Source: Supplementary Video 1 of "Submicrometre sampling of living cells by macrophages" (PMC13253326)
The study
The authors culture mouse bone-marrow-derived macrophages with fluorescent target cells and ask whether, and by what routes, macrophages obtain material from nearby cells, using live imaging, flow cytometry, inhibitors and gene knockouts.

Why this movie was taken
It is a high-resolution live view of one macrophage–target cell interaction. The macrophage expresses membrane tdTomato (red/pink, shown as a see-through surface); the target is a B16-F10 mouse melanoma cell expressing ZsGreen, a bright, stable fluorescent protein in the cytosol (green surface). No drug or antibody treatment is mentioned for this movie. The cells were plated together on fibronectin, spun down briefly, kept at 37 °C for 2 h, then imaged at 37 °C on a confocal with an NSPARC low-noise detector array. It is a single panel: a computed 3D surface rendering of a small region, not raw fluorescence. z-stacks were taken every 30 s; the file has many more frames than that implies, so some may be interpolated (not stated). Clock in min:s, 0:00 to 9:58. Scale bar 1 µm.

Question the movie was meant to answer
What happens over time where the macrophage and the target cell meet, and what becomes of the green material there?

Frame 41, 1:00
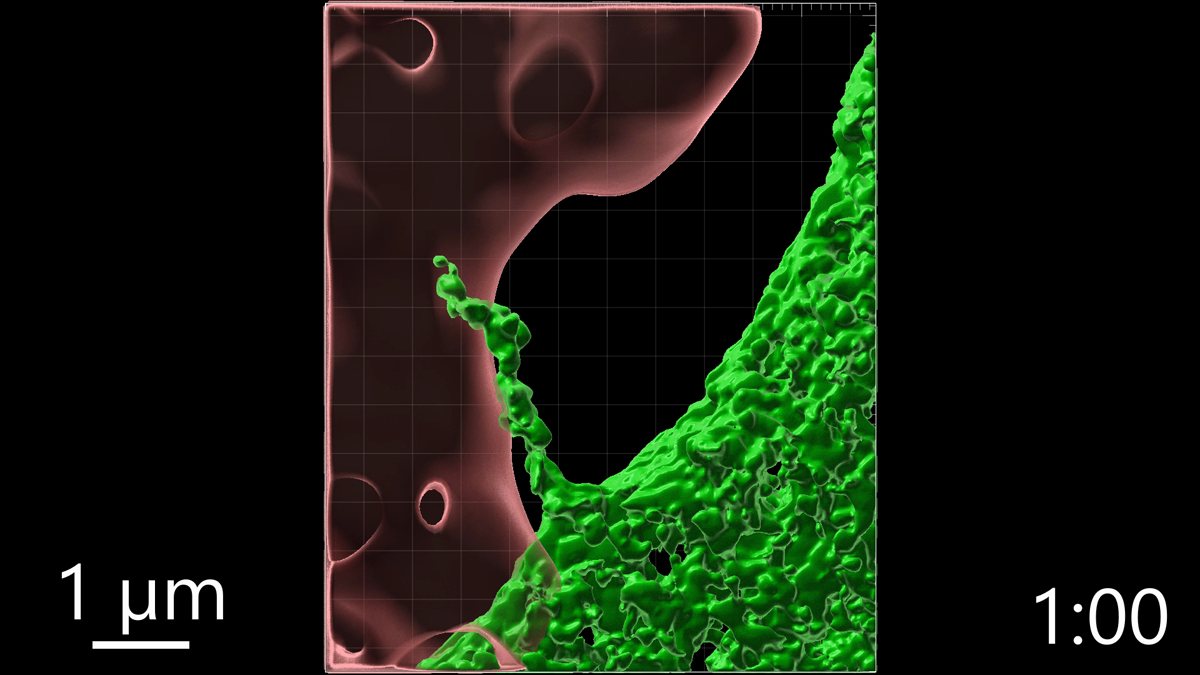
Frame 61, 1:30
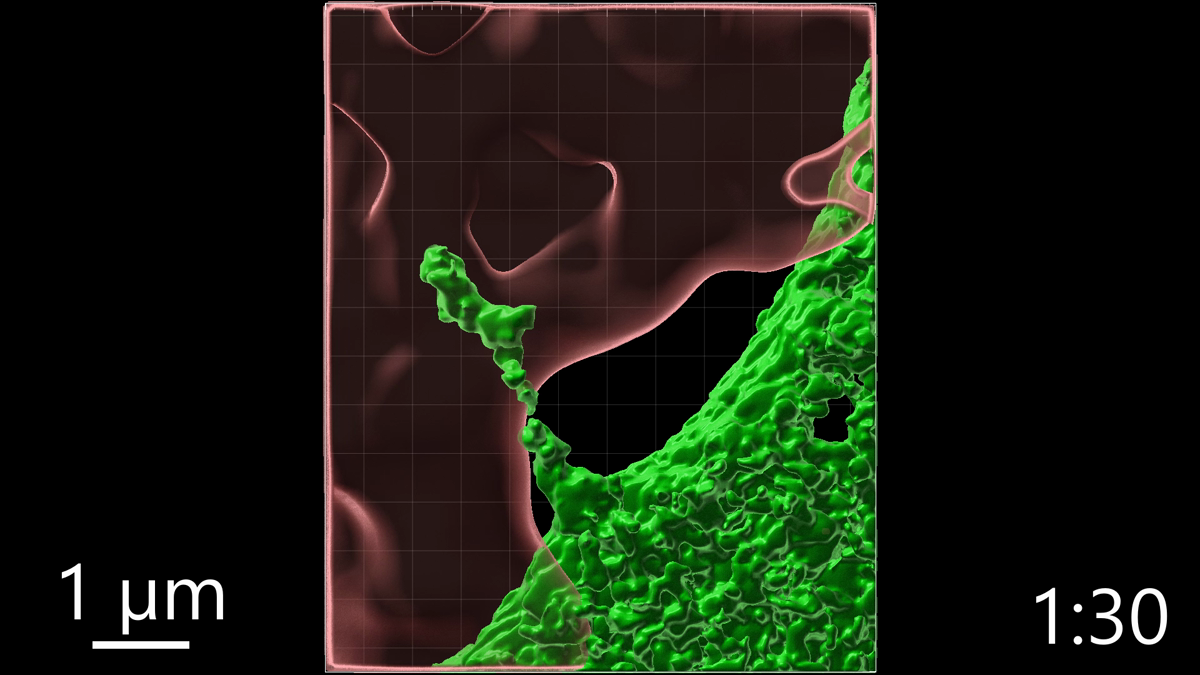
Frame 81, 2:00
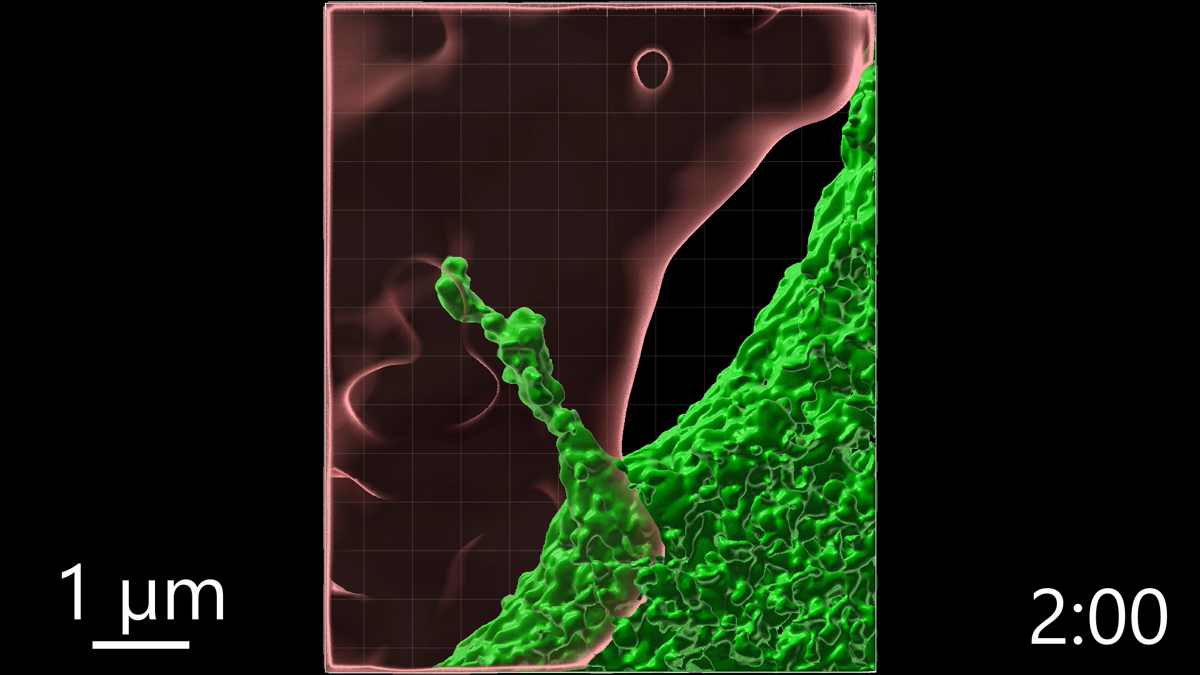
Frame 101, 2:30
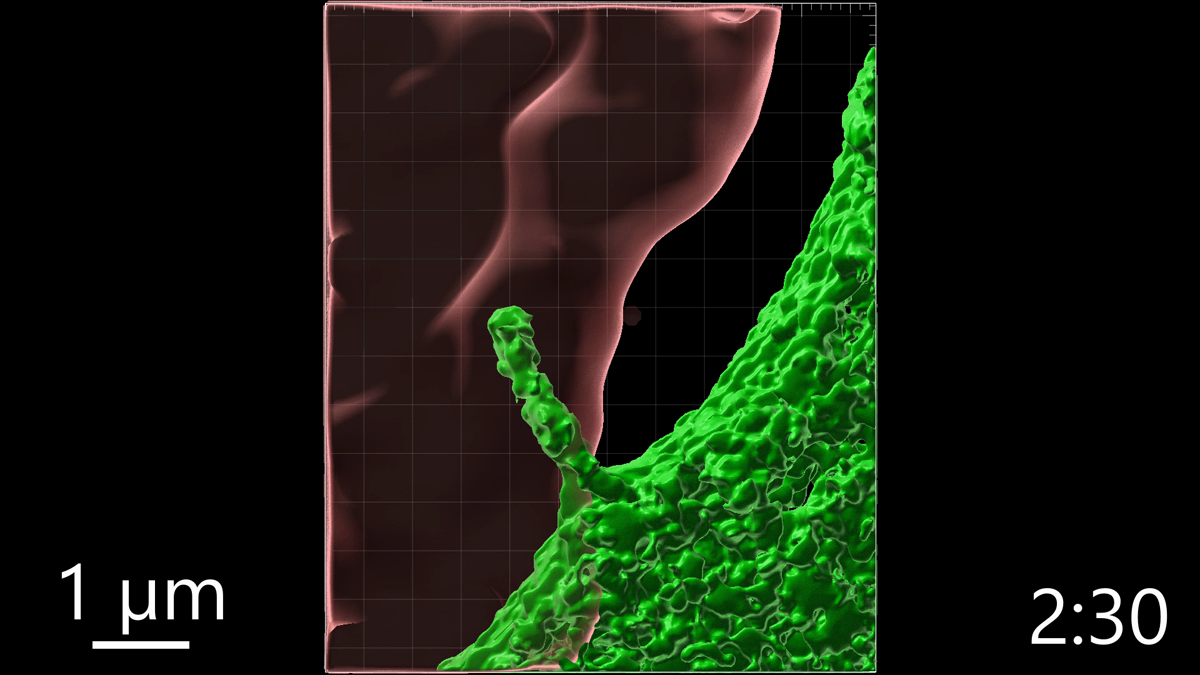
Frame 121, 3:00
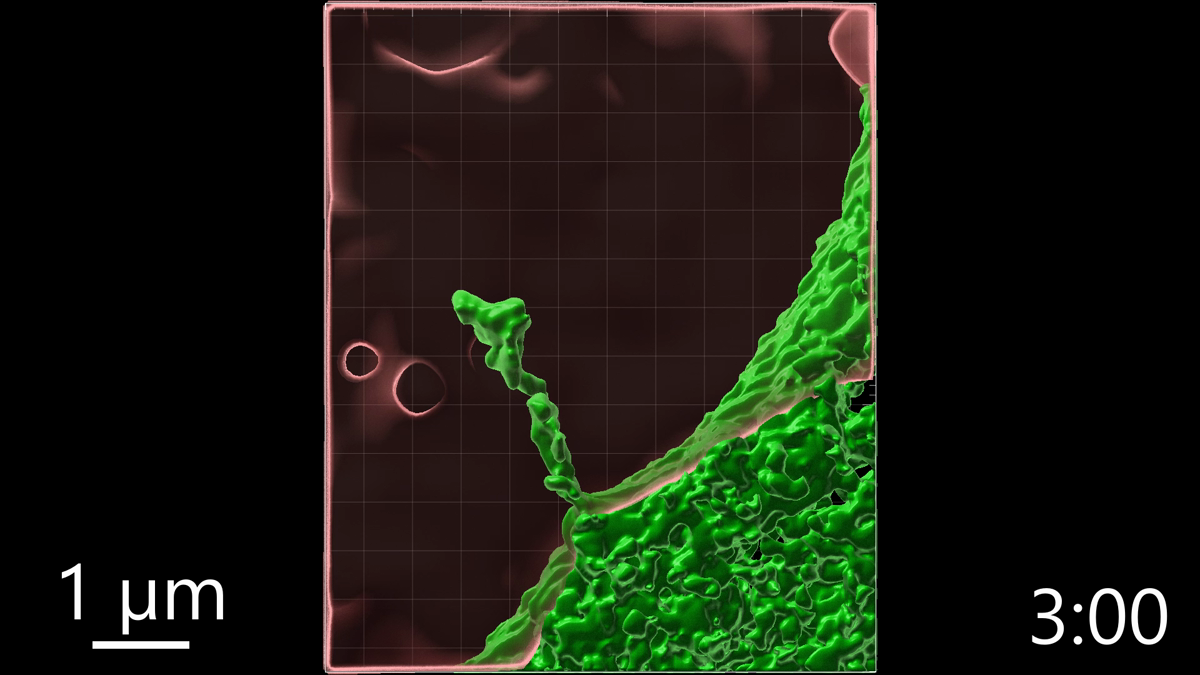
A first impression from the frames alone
The strand tip and later the free fragment keep returning to one fixed spot in the macrophage. The melanoma strand's tip sits at nearly the same place at 1:00, 1:30 and 2:00. It leaves at 2:30, when no ZsGreen remains there. The farther of the two pieces lies there again at 4:01, and the outer end of the fragment at 5:31, 6:01 and 6:31. By eye these positions agree to about 0.2-0.3 µm in projection, while macrophage edges move 1-3 µm between stacks. The notes say only that the fragment stays within about 1 µm of an earlier tip. Return to a vacated spot suggests a lasting local structure in the macrophage, such as an adhesion patch, a standing groove or a substrate-anchored site, that captures the strand repeatedly. A thread too thin to render, left at the site, would explain it equally well.

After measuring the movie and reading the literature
Tumour strand end revisits one spot; capture unproven
In one filmed event, the end of a melanoma strand and the piece that breaks off appear at nearly the same place in 7 of 20 image stacks, but this fits an end wobbling about a part that stays put as well as it fits a special capture site in the macrophage.

First, what could not be tested: depth over time, sub-threshold ZsGreen and stage drift all need raw stacks, and there is one event of this kind to examine.

Does a macrophage hold the end of a stretched melanoma strand at one special place? The movie contains 20 independent stacks. In 7 of 20, in three bouts between 1:00 and 6:30, the outermost green end lies within 0.135 µm of a common point; between bouts the nearest rendered green is 0.35-0.77 µm away. So the coincidence is real, in projection.

It does not single out that spot. A second point, 0.7 µm away, has green within 0.11 µm in 16 of 16 stacks up to 7:30. The strand passes it and the severed piece stays there. What comes and goes is the outer half micrometre, and the landmark changes from strand tip to crumb to fragment arm.

Is the clustering surprising? Against the same steps reordered, yes (p=0.003-0.009). Against a confined cloud without a site, not clearly (p=0.13 for the first 14 stacks, 0.052 for all 20), and the number of returns is ordinary. With the observed jitter the test would find a real site only 16% of the time, so a capture site is unsupported, not disproved. A red surface feature is present at the spot in only 3 of 20 stacks, fewer than at most positions, but actin and integrins were not imaged.

What survives is narrower: in this one event the detached piece is confined. From 4:00 to 7:30 its centroid moves 0.33 µm net while the tumour margin moves 1.5-2.3 µm, and the area it always covers exceeds all 150 random walks. That some point stays covered is itself ordinary (p=0.59).

The likeliest account is a loosely held, pronged piece whose outer arm swings, tilts or dims. The published side view at 7:00 shows it about 0.9 µm deep (by eye). Its area more than doubles between 5:00 and 5:30. Against dimming, the authors' volumes from 6:00 to 8:30 are nearly constant in five of six stacks. The same side view puts the piece near the low-z membrane, leaving basal anchoring open. Cause is untested throughout.

Irregular motion of small phagosomes is known, and the authors show later movement of this piece. They print these stacks in Fig. 3b without discussing position. Video 2 shows no comparable site, a weak test. Raw 3D tracks with fiducials and an actin or integrin marker would decide.

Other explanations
1. A lasting capture site at A (adhesion patch, groove, substrate anchor): about 12%. For: 7 of 20 stacks in three bouts within 0.20 µm; the test has little power at this jitter; at 7:00 the piece lies about 0.2 µm by eye from the low-z macrophage membrane, so basal anchoring is open. Against: 13 of 20 stacks elsewhere; returns no more frequent than under nulls; a red surface feature is present at A in only 3 of 20 stacks, 17th percentile of a grid of positions, though the red channel is a scaled rendering and actin or integrin is not imaged.

2. An invisible thread left at A, the tip never leaving: about 15%. For: strand gaps open and close between stacks and the surface is thresholded. Against: nothing rendered within 0.35-0.77 µm of A between bouts. Cannot be tested without raw data.

3. Unconstrained slow diffusion: about 5%. For: detached-piece MSD 0.034, 0.067, 0.107 µm² at lags 1-3. Against: flattening to 0.152 at lag 6; always-occupied area exceeds the walk null; outer-end MSD over the first 14 stacks does not grow (0.20, 0.28, 0.36, 0.24, 0.15).

4. Imaging: repeated frames excluded, since 20 different stacks. Stage drift not measurable without fiducials; about 3% as a cause.

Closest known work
PMC13253326 (source, passages read): same event; no position claim.

PMC5719076 (passages read), nearest on motion: 1 µm phagosomes move irregularly with frequent reversals while 3 µm ones go steadily to the nucleus. Same: a small internalised body without steady inward transport. Differs: beads, several minutes of track over many µm. Left as new: only that, in one event, a severed melanoma piece stayed confined for minutes after the strand withdrew.

PMC12716991 (passages read): multiple bites along the surface of the target interface; opsonised targets; no recapture at a fixed spot in the passages read.

PMC3022012 (passages read): submicron puncta move inside the macrophage near the contact within minutes.

PMC9329332 (phagocytic podosomes), PMC5524646 (amoebic trogocytosis tunnels): openings in search results only; leads, not tests.

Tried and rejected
Site at A against permuted steps, random-direction steps, a 14-stack permutation, an equal-spread cloud and a uniform box: significant against walks and box, not against the cloud; power only 0.16 at the observed jitter. Lasting red feature at A: 3 of 20 stacks, below typical; at B 6 of 20, 59th percentile. B as a special point: 8 of 8 occupancy is ordinary (p=0.59), only the size of the always-occupied area is unusual. Free diffusion: not sufficient. Interpolation: rejected. Video 2: no comparable site, weak. My earlier wording "by chance" and "artefact" went beyond the evidence and is withdrawn. Literature searches on repeated uptake at one site found nothing closer.

